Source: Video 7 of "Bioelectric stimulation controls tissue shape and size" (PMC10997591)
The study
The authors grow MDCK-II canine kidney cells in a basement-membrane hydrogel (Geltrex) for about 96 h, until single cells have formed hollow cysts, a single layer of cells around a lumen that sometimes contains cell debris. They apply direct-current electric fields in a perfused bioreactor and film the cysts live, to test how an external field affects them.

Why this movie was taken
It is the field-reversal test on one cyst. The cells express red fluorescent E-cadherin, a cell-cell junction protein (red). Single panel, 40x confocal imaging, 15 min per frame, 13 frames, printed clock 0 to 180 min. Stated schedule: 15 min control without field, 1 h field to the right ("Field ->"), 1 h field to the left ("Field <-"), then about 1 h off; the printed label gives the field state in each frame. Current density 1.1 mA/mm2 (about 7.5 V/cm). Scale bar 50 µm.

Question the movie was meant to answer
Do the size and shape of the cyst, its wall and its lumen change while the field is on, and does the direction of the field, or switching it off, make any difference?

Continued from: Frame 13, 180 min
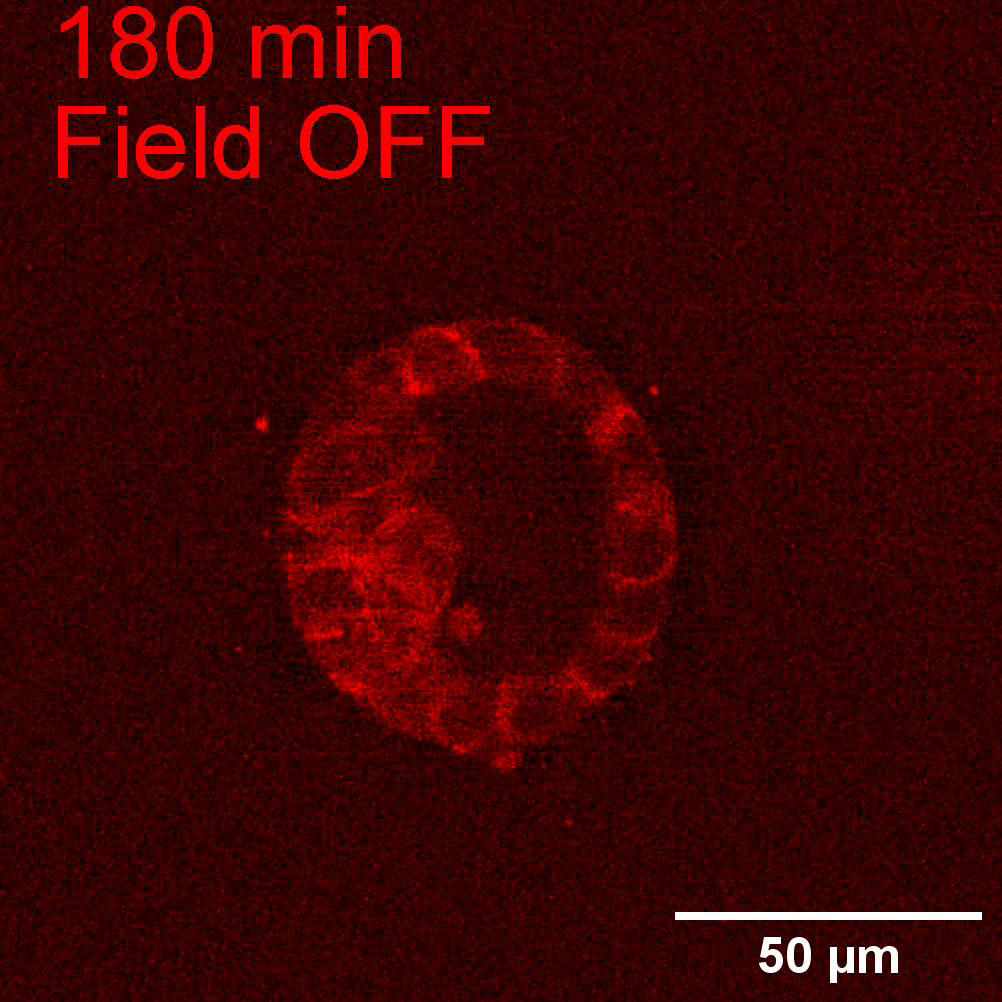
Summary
An MDCK-II cyst is a sealed epithelial shell: E-cadherin joins neighbouring cells around a fluid-filled lumen, and ion transport, osmosis, wall tension and the gel set its shape. At rest (0–15 min) this cyst measured about 58 × 62 µm, with a 13 µm wall at the pole the first arrow points toward and a thicker, irregular opposite side. With the field on, the downstream cells grew from about 14 µm (15 min) to 33 µm (60 min) as their junctions crowded together, while the opposite wall thinned to a few micrometres. After reversal, the tall wall collapsed to 7 µm by 90 min and the new downstream wall reached 32 µm at 105 min and 37 µm at 120 min. The cyst enlarged to about 68 × 77 µm at 105 min, then shrank to about 63 × 68 µm by 135 min, mostly from the lumen. After switch-off, the walls converged to about 11–12 and 28–29 µm by 180 min. Sliding of cells along the wall toward the arrow pole is the best-supported cause of the asymmetry: nuclei tracked in another cyst of this study moved that way. Cytoskeletal contraction and water entry into cells may contribute.

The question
Yes for wall and lumen shape, and direction matters: the wall downstream of the arrow thickened, the lumen shifted upstream, and both reversed with the field. The 30–60 min frames show the first response, 90–120 min the inversion, and 150–180 min partial recovery without the field. This part is clear, because drift or focus would not follow the field twice. Size did change, but did not invert: the section area was about 14% above its start at 60 min and 40% at 105 min, fell to 17% by 135 min while the reversed field was still on, and settled near 22% by 180 min. The 105, 120 and 135 min frames share sharp gel specks, so focus hardly explains the rise and fall. There is no unstimulated three-hour control; another cyst of the study grew only about 3% in its field-free first hour. The result is one cyst in one optical plane. Lumen volume cannot be measured, and full recovery was not filmed.

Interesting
First, the second response looked about twice as fast: the new downstream wall rose from 4–5 to 32 µm in 30 min, against roughly 0.5 µm per minute at first. The first field may have primed the cells, or this side's extra cells may have exaggerated the height; the 75 and 90 min sections were also out of plane. Confidence is low; randomising the first direction across many cysts would test it.

Second, wall shape and cyst size are separable. The cyst deflated from 105 to 135 min while the asymmetry was greatest, and after switch-off the walls converged while the outline held steady. Another cyst of the study became asymmetric with little inflation, and a blebbistatin-treated cyst still inflated, so inflation does not seem to need full myosin activity. Fluid may have leaked through the stretched wall or been reabsorbed. Confidence is moderate for the separation and low for the cause; 3D volumetry with a lumen dye, with and without CFTR or NKCC1 inhibitors, would test it.

Third, wall cells thinned to 2–3 µm, lost visible junctions in this plane, then showed short radial E-cadherin contacts again, without collapse of the cyst. Junctions may shorten and rebuild while the barrier largely holds; unstimulated MDCK cysts exclude dextran [PMC12238380]. I am confident of the flattening, less so of the barrier, given the deflation. ZO-1 imaging with a dextran leak assay would test it, and 3D nuclear and membrane tracking through a reversal would show whether cells slide back.

